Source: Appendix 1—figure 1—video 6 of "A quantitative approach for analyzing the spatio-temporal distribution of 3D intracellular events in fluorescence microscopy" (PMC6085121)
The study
The authors present QuantEv, software that measures where labelled structures lie and move in a cell and compares conditions statistically. They apply it to Rab6 and Rab11 membranes in cells of different shapes.

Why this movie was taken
It is an example from the Rab11 dataset: a human RPE1 cell spread on an ordinary coverslip, without a micropattern to fix its shape, treated with Latrunculin A (3 µM final), which inhibits actin polymerization. Single greyscale panel; bright signal is fluorescently tagged Rab11, marking recycling membranes (the text says mCherry-Rab11, the methods Rab11a-GFP). Live TIRF microscopy, 100x objective, so mainly membranes near the cell surface; the authors note that unpatterned cells are more mobile and their sequences not in focus. Frame interval, time relative to drug addition and scale are not given for this movie.

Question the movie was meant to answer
How are Rab11-positive membranes distributed, and how do they move, in an unpatterned cell treated with Latrunculin A?

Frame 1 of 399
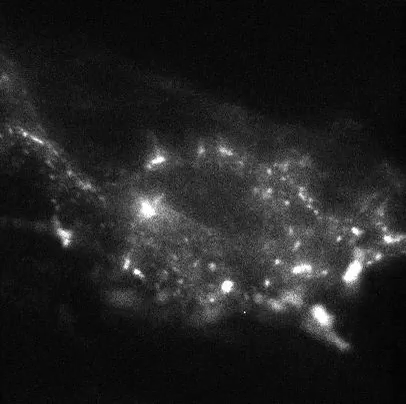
The Rab11 recycling system here is split between many small carriers and a few large, bright accumulations, several of them at the cell margin. Rab11 is a small GTPase that, when GTP-bound, sits on recycling endosomes and recruits motors and tethers as internalized receptors and membrane return to the surface. In other work, Rab11 carriers travel over long distances on microtubules with kinesin and dynein, then engage cortical actin, partly through myosin V, before docking and fusing. Latrunculin A sequesters actin monomers, so the movie asks how the carriers are distributed and move when actin filaments are depleted.

Small puncta are scattered through the cell body, and others line up along a narrow arm, as expected if carriers follow microtubules, which are not labelled. A hazy concentration beside a dark, vesicle-poor region, probably the nucleus, may be the pericentrosomal recycling compartment. The brightest bodies sit at the base of tapering processes, beside an inward-curving edge. This shape fits a cell whose weakened cortex has retracted around remaining attachments, and the bodies may be endosomes clustered where actin-dependent delivery fails. Thicker, folded cytoplasm could also brighten these sites, and without a pre-drug frame neither feature can be assigned to Latrunculin. A single frame cannot show which membranes are moving.

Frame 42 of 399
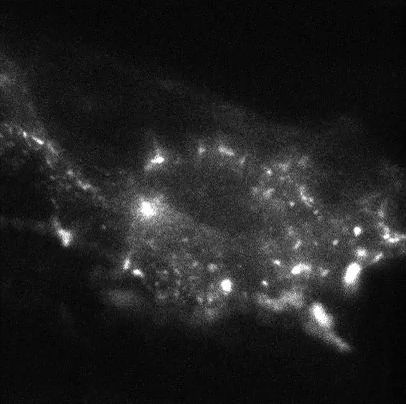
The Rab11 compartments are mostly holding their places, with slow local remodelling rather than net redistribution. The perinuclear concentration and the concave cell edge stay put, and the large body at that edge only rocks slightly, so any retraction that shaped this margin is not visibly continuing.

Small puncta persist and shift by only about their own width, and not in a shared direction, which argues against drift of the whole cell. No carrier draws out a long straight run in any recorded image of this interval. This looks like confined motion, probably of endosomes tethered to microtubules or caught in residual cortex. Without a known frame interval, very fast carriers could still escape detection and no speed can be given.

Near the processes beside the concave edge, an elongated Rab11 structure becomes compact and round, and the diffuse membrane beside the large marginal body resolves into a more distinct spot. An endosomal tubule may have retracted or turned end-on; a change of depth in the TIRF field could look similar. Without an untreated comparison, the limited mobility cannot be credited to Latrunculin.

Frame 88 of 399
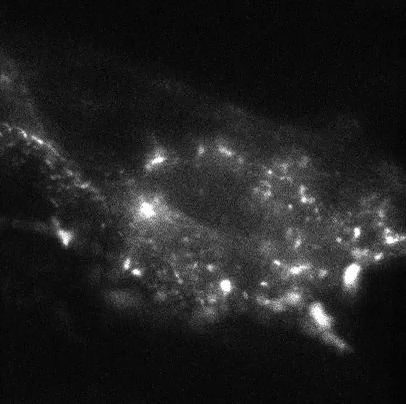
The Rab11 endosomes are changing shape where they sit, while the large compartments stay fixed. The perinuclear concentration, the marginal bodies and the concave edge have not moved, so the cell shows no new retraction.

In the cytoplasm beyond the nucleus, an oblique chain of Rab11 membrane gradually bends into an L shape with distinct knots and then keeps that form. Near the processes beside the concave edge, a round endosome becomes elongated, while a bright body deeper in the cytoplasm spreads into a longer, less compact streak and starts to dim. These opposite-looking changes fit tubular-vesicular endosomes being pulled or pivoting on microtubules, though reorientation or depth changes within the TIRF field could contribute. In other cells, branched actin at the bud neck marks where endosomes divide [PMC9274145], so actin loss could favour remodelling without release, but that is a guess here.

Along the narrow arm, puncta brighten and dim but mostly keep their places in line, consistent with carriers parked on persistent microtubule tracks. No carrier makes a long run.

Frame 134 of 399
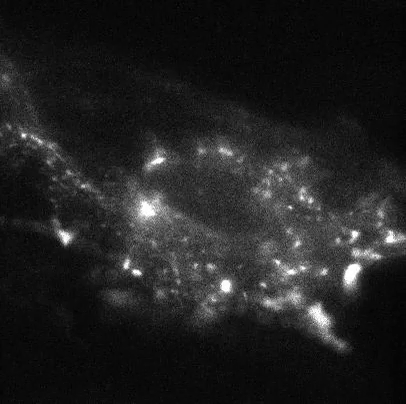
One bright Rab11 membrane is breaking down locally while endosomes near the concave edge rearrange their connections. Deeper in the cytoplasm, the bright streak separates into knots that stay side by side and loses nearly half of its remaining signal, while the perinuclear concentration and the cell as a whole keep theirs. General bleaching would not do this, so its membrane is probably dispersing into carriers too faint to see or moving out of the TIRF field. No carrier is seen leaving.

Beside the large body at the concave margin, a distinct round spot and its hazy neighbour gradually become one continuous streak, and the spot loses its prominence. The spot could be fusing with, or flattening along, an adjacent tubule, but close apposition would look the same at this resolution. This reverses the separation seen there earlier, so that separation was probably not a completed fission. The L-shaped chain also loosens into an oblique row.

Reversible joining and parting fits endosomes being tugged by microtubule motors without being carried away. Actin loss could limit their release, but nothing here tests that.

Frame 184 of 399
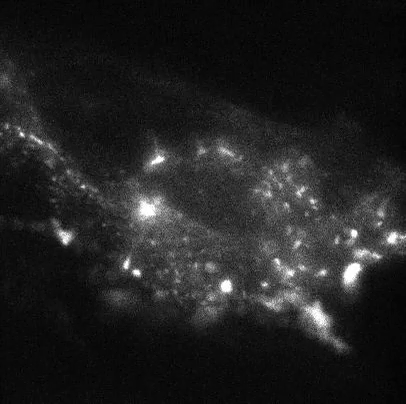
The Rab11 system stays locally confined, with the clearest change in the cluster beyond the nucleus. There, the oblique row that had loosened from the L shape continues to open: its two brightest knots move gradually apart, leaving a clearer gap, and small puncta become distinct near its outer end. This fits either an endosomal tubule separating into pieces or neighbouring endosomes shifting slightly on microtubules. A membrane thread too faint to see could still join them, so fission is not established.

Beside the concave edge, the streak next to the large marginal body persists, so that joined arrangement is more lasting than a brief contact. The knots deeper in the cytoplasm remain side by side and keep dimming, with no carrier seen leaving. Near the base of the tapering process below them, a compact membrane patch spreads into a hazier band, perhaps by flattening or moving in depth.

The perinuclear concentration, the large marginal bodies and the cell edge hold position, so local remodelling still produces no net redistribution.

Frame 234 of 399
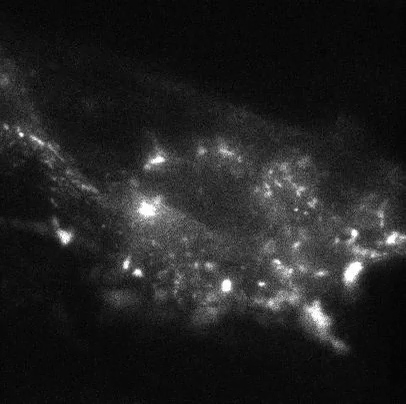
One Rab11 endosome begins to leave the cluster beyond the nucleus, while others stretch into thin membranes in place. The departing endosome can be followed without a break; it moves away by between two and three times its own width, most of it early in the interval, while a small neighbour only wanders and the large compartments stay still. Its independent, persistent shift argues against cell drift, but it is gradual, unlike a sudden motor run. It may be carried intermittently on a microtubule or on a microtubule that itself bends.

Beside the concave edge, a round endosome above the large marginal body gains a tail toward the streak below it, and that streak becomes thinner and longer. Farther out, two stacked spots merge into a line. Motor pulling could draw such tubules along microtubules, although separate endosomes aligning would look similar. Actin loss might slow their scission, but this remains a guess.

In the narrow arm, short streaks lie along nearly parallel lines, suggesting several microtubule tracks. The perinuclear concentration and cell edge remain fixed.

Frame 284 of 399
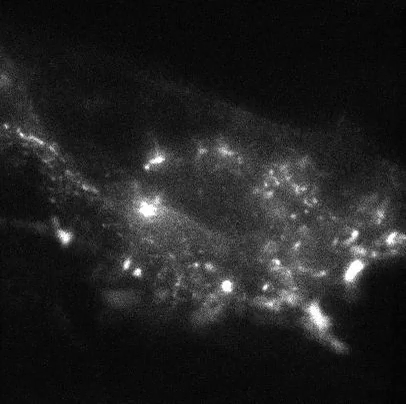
The endosome leaving the cluster beyond the nucleus keeps going, by another two of its own widths or slightly more, while most other Rab11 membranes stretch, pivot and recoil in place. Its direction turns as it goes, so it follows a bent path or changes tracks. Near it, one knot opens into several adjoining spots that do not depart.

Beside the concave edge, the thin membranes prove short-lived: the streak gathers into a compact knot with a fainter spot beyond it, and the line farther out rounds up again. Sustained motor pulling is therefore less likely than brief pulls followed by relaxation, or tubules tilting out of the TIRF field. Deeper in the cytoplasm, the once-bright streak has nearly faded out, while a short endosome becomes linked to its neighbours by a faint, thin membrane. A small isolated endosome swings from lying flat to a steep angle with little displacement, as if tethered at one point.

At the nuclear rim, a compact spot sharpens at the tip of an elongated body early in the interval and stays beside it, so a bud may form without being released. Streaks in the arm join into a longer line. The perinuclear concentration and cell edge remain fixed.

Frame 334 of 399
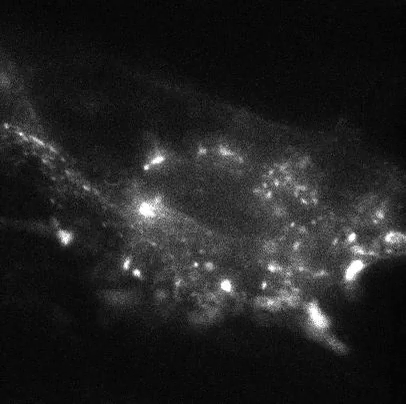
Two small endosomes now move away from the cluster beyond the nucleus. The one already under way makes its quickest shift early on, more than two of its own widths, then stops and drifts slightly back; counted from where it began to leave, it has travelled about six widths. This is a real local relocation, though it stays in the same part of the cell. The second creeps away, dims briefly and reappears about two widths farther on in the next images, beside a fainter spot. The gap is short enough that it is probably the same endosome, and the sudden step fits a brief motor pull.

Beside the concave edge, the compact knot abruptly draws out again into a streak, while the endosome above it loses its tail and rounds up. This repeat supports brief pulls and relaxations over steady motor traction, though tilting in depth is not excluded. Deeper in, an oblique endosome suddenly lies flat in the same place, probably pivoting or being tugged.

The lined-up arm membranes, large marginal bodies, perinuclear concentration and cell edge persist, so these small escapes do not redistribute the pool.

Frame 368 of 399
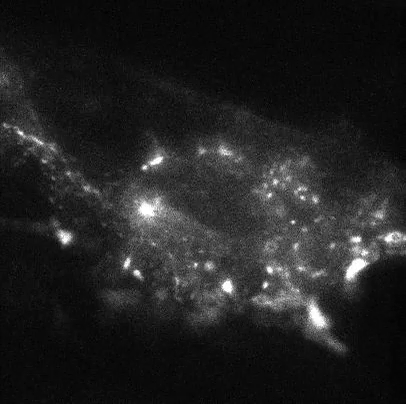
The Rab11 endosomes beside the concave edge go through another round of stretching and gathering, with neighbours only a vesicle-width apart changing in opposite ways. The round endosome above the large marginal body flattens into a short rod about midway through the interval and stays that way, while the streak below it shortens into clustered knots. A shared focus shift would not readily produce these opposite changes, so local pulling and relaxation on separate microtubules remains likely, although each membrane could also tilt independently. The large body itself is turning slowly to lie more nearly along the edge.

In the cluster beyond the nucleus, the outer knots become more distinct without dispersing. The endosome that had left it holds its new position and stays bright, so its departure has ended but has not reversed. The dimmer second one lines up with a faint neighbour as a streak. Neither goes farther, so both appear to have been caught again after a short trip.

The aligned arm membranes, perinuclear concentration and cell edge persist. The pool is still remodelled locally rather than redistributed, but without an untreated cell this cannot be attributed to actin loss.

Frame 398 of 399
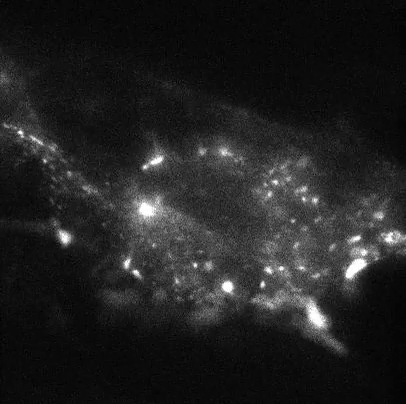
The Rab11 system ends the movie with its overall layout unchanged: endosomes reshape where they sit, and the pool does not relocate. Near the concave edge, the short rod above the large marginal body tilts and lengthens, then stays oblique, while the endosome below it barely moves. This again suggests an independent local pull or pivot.

Deeper in, the hazy membrane beside a bright endosome condenses gradually into a distinct second spot. A tubule may have gathered into a vesicle, but the spot remains alongside, so neither scission nor release is shown. Just below, a small endosome swings more upright and shifts by less than its own width. In the arm, the long line becomes more broken, so the joined streak was probably separate membranes sharing a track.

The perinuclear concentration, marginal bodies and cell edge persist, and the endosome that left the cluster stays where it stopped. Tethering with weak release could explain this confinement, but actin loss need not cause it: in HeLa cells, Latrunculin A nearly doubled the proportion of fast-moving myosin-Vb vesicles [PMC2533098]. Without untreated cells or a known frame interval, the drug's contribution remains unresolved.

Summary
Rab11 marks recycling membranes. In other cells, microtubule motors carry these membranes outward, and cortical actin helps capture and release them at the surface. Here a persistent Rab11 pool is remodelled locally, with a few short relocations but no redistribution.

In frame 1, Rab11 lies in a perinuclear concentration, bright bodies at process bases, scattered puncta and files along the narrow arm. All remain at frame 398, and the cell outline changes little. By frame 88, the oblique chain beyond the nucleus has bent into an L. It opens by frame 184 and forms a looser group of spots by frame 398. From frame 184 to about 302, one endosome leaves that cluster and travels about six of its own widths, then stops. Deeper in, the brightest elongated membrane breaks into knots by frame 134 and loses about nine-tenths of its signal by frame 284, while the rest of the cell does not dim. Near the concave edge, membranes stretch by frame 234, gather by 284, then stretch and shorten again through 368. The large body there does not lengthen overall, but turns by about 20 degrees between frames 110 and 398 to lie more nearly along the edge. Brief motor pulls on tethered endosomes probably explain much of this, though movement in depth contributes uncertainty.

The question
This movie answers partly. The distribution is clear: Rab11 membranes are uneven, concentrated beside the nucleus and at process bases, dispersed in the cytoplasm and aligned in the arm (frames 1 to 398). Movement is mostly confined, as pivoting, stretching and shifts of about a vesicle width. Two endosomes are exceptions: the one described above, and a second that steps away by about two widths near frame 328. No long straight run appears in any recorded image, although other cells from the same study do show some; their label and treatment are not stated, so they are not controls. Each image is stored twice and the frame interval is unknown, so speed cannot be calculated. Without an untreated or pre-drug cell, neither distribution nor confinement can be attributed to Latrunculin A. In HeLa cells this drug made myosin-Vb vesicles faster, not slower [PMC2533098].

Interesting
1. Neighbouring endosomes at the concave edge change oppositely by frame 368: one flattens into a rod while the other shortens. They may be pulled independently by motors. I am moderately sure of the difference, less of its cause. Imaging microtubules alongside Rab11 in 3D, with and without acute dynein or kinesin inhibition, would test it.

2. The Rab11 body at the base of the process farthest along the concave edge changes from a spot with a tapering streak in frame 1 to an open arc, then by about frame 323 to an outline closed around a dark centre, still present at 398. This could be a swelling endosome or vesicles packed around unlabelled material. I am fairly sure of the outline, but not of its cause. Super-resolution imaging with a fluid-phase cargo, or correlative electron microscopy, would distinguish these.

3. The arm's files keep their path, and most of their spots keep their positions while brightening, dimming or joining into streaks (frames 1, 234, 334, 398). Stable microtubules may hold parked carriers there. I am confident of the alignment and fairly confident of the parking, but not of what holds them. Photobleaching a segment would show whether membrane exchanges at fixed sites, and nocodazole whether the path needs microtubules.

